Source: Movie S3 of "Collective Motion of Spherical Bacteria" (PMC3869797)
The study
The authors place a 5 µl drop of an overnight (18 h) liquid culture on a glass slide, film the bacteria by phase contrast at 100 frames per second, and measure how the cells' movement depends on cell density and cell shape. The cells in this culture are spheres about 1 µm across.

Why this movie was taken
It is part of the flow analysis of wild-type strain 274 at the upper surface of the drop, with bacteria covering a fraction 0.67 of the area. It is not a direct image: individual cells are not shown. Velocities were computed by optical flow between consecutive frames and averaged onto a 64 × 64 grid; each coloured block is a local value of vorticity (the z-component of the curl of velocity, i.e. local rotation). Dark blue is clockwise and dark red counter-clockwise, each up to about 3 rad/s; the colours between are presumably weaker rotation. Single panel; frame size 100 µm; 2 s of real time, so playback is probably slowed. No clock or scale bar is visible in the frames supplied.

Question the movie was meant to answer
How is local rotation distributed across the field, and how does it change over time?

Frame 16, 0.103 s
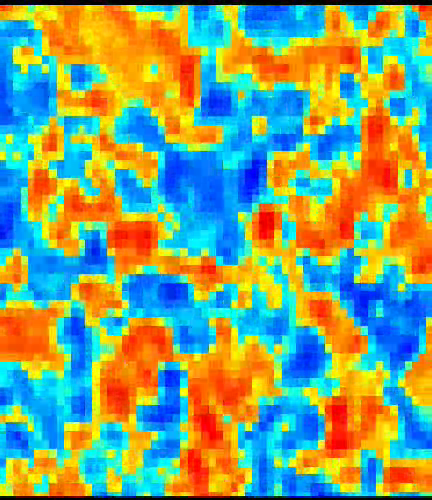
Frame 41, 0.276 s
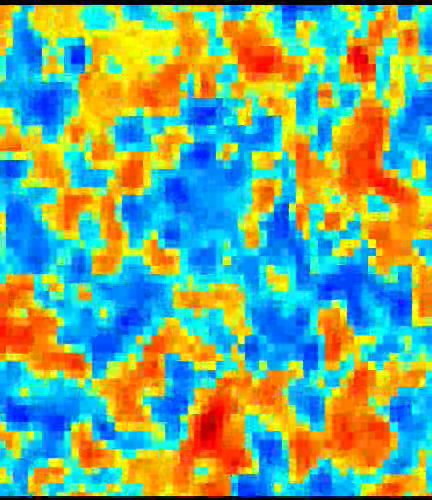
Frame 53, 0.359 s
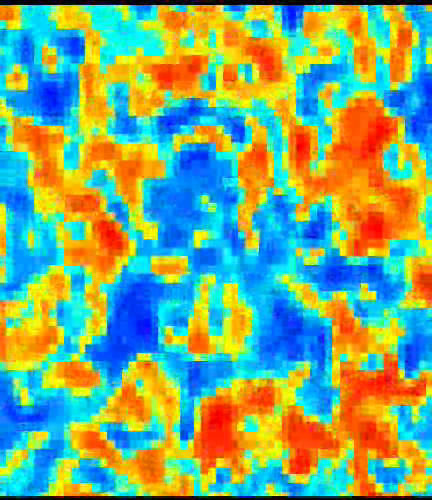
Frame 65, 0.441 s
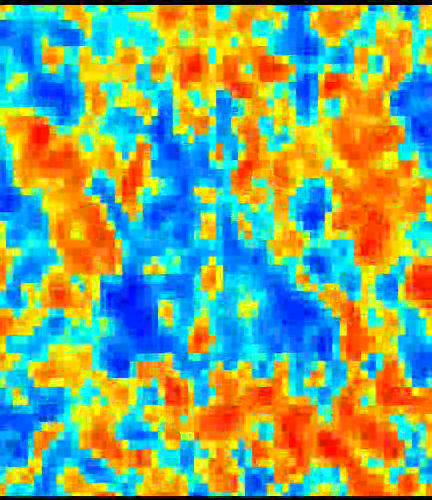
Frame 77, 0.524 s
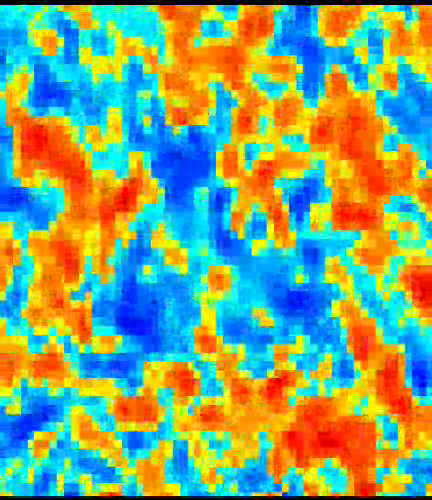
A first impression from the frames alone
One right-hand site rotates counter-clockwise in nearly every sampled frame for about 1.5 s. The notes treat the early right-hand counter-clockwise band (0.1-0.4 s) and the upper-right column (from about 1.0 s) as separate events. Across the contact sheets, counter-clockwise rotation stays at nearly the same site from about 0.055 s to about 1.54 s. It changes shape, links and strength and shifts only slightly toward the right edge. That is several times the measured memory of the pattern (about 0.2 s by block, about 0.4 s smoothed). Constant turnover of swimmers should erase such a preference. Possible causes (inference) are a slow background shear in the drop, a clump or non-motile patch steering the swimmers, or repeated renewal by one neighbouring stream. Chance is possible, because the area share of each sign is near half.

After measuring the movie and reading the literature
Long same-way spin at one site: probably chance
One patch of a swirling bacterial layer turned counter-clockwise for about 1.6 seconds and then reversed; this is a strong but not clearly exceptional case, since other patches in the same film keep one direction as long and the fine pattern inside the patch was replaced along the way.

The movie maps local rotation in a one-cell-thick layer of swimming Serratia. The first reader saw a patch near the right edge turning counter-clockwise for 1.5 s, far longer than the pattern's memory.

Limits first. No phase-contrast images of this field, longer film or original velocities exist among the files, so an obstacle cannot be directly excluded. Two measurements lean against a pure chance account, given below.

The observation holds, for one site in one clip. The patch mean is counter-clockwise in every distinct field from 0.05 to 1.54 s, never below 65% of its blocks, and then reverses. Its unbroken run is 117 of 146 fields. Individual blocks are less steady, with a median run of 0.74 s.

The inference that something must hold it in place is not supported. A correlation time is an average, and averaging over 15 x 25 µm lengthens memory. Surrogates with the same space-time spectrum usually contain a box that keeps its sign for the entire movie. In the film, 9 of 49 overlapping tiles and 4 of 24 non-overlapping boxes last about 1.5 s. The site was chosen after looking. The fine pattern inside it is replaced during the run (r 0.19 between 0.9 and 1.1 s), as in steadiest boxes of surrogates; a single unchanged vortex is unlikely, and treating early and late bands as separate was reasonable.

Against this: the steadiness, though not the duration, of the best box is at the edge of surrogates (0 of 60 periodic; p=0.03 padded), and runs across the field are longer than surrogates even with the site removed (77.8 against 67.9 fields, p=0.02). Non-overlapping boxes show no clear excess (p=0.12-0.15). I therefore rate ordinary persistence at about 75%, with a weak field-wide excess the main alternative.

The one independent movie, S1, has comparable runs in 4 of 6 separate boxes if it plays at 28 frames/s, but 0 of 6 at 100; the rate is inferred. Movie S2 is the same clip. It agrees at the site mainly over 0.1-0.9 s and disagrees from 1.0 to 1.6 s; its arrowheads are unresolved and the disagreement could not be repaired, so the late half rests on S3 alone.

The paper reports a 0.15 s vorticity correlation time and plots a tail to nearly 1 s, but no site-wise runs in any figure or supplement. Times for vortices to keep direction were measured in another bacterium among pillars (PMC6203773). What is left is a run-length count in one clip. Low interest.

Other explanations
Weak field-wide excess persistence, site included (about 12%). For: the a check, 37 and 39 excesses. Against: one clip; display values are compressed and remapped; non-overlapping boxes give p=0.12-0.15.
Slow background shear (about 5%). For: S2 time-mean flow is 20.7 of 36.3 µm/s rms, though 2 s averages few correlation times and S2 direction signs are reconstructed. Against: reversal at 1.6 s; vorticity autocorrelation near zero by 1.1 s; the authors used a ring and sealed chamber against drift. S1 mean flow is 0.65 of 3.25 half-pixels per frame, but that is another field.
Clump, debris or non-motile patch (about 4%). For: pillars stabilise vortices. Against: reversal, rightward shift. Not excluded; no image of the field. Fig 1A at the same coverage shows no obvious large clump but is not known to be this field.
Processing (about 4% as main cause). For: first fields are finer grained (lag-2 block correlation 0.46 to 0.59), next-field r 0.95. Against: decay agrees with Fig 5B.
S2 check, partly against. S2 matches S3 field-wide (r 0.44 near zero lag, about 0 when flipped or rotated; 0.67 smoothed). At the site S2 curl is mainly CCW over 0.1-0.9 s (slightly negative at 0.7 s, and negative at 0 s), but opposite to S3 from 1.0 to 1.6 s; local r falls to -0.46 at 1.5 s. Arrowheads are unresolved and signs assigned by continuity, so this may be a sign error: conflict is concentrated near the site at 0.6-1.2 s, yet no rectangular sign flip repaired it and the arrow-shape test failed. The late half rests on S3 alone.

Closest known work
PMC3869797 (source, opened): same experiment; gives mean vorticity memory and its tail; does not give site-wise runs.
PMC6203773 (opened, passages): nearest measured quantity. B. subtilis in a pendant drop with pillars; probability that a vortex keeps its direction decays exponentially, longer in stable lattices. Differs in species, pillars and vortex scale.
PMC11929451, PMC4742889, PMC4598630 (abstract openings only): persistent or reversing vortices in wells; friction-stabilised vortex lattices; cell trajectories in swarms.
Left as new: only run-length counts for this one Serratia clip, with a small unexplained excess over surrogates.

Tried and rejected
Arrow-direction test in S2: no coherent signal. Patch flips to mend S2 signs: none lowered the conflict. First S1 PIV gave no output; half-resolution rerun had correlation peak 0.64 against 0.15 for an unrelated pair. S2 as replicate: same clip. One unchanged vortex: disfavoured by pattern turnover. Rank among boxes as significance: the site was selected after viewing. My earlier statement that 77% of S1 positions run 1.54 s counts overlapping positions over the whole movie; replaced by 4 of 6 independent boxes, and dependent on frame rate. My earlier statement that the persistence excess is purely field-wide is narrowed: steadiness at the site is also at the edge of surrogates.

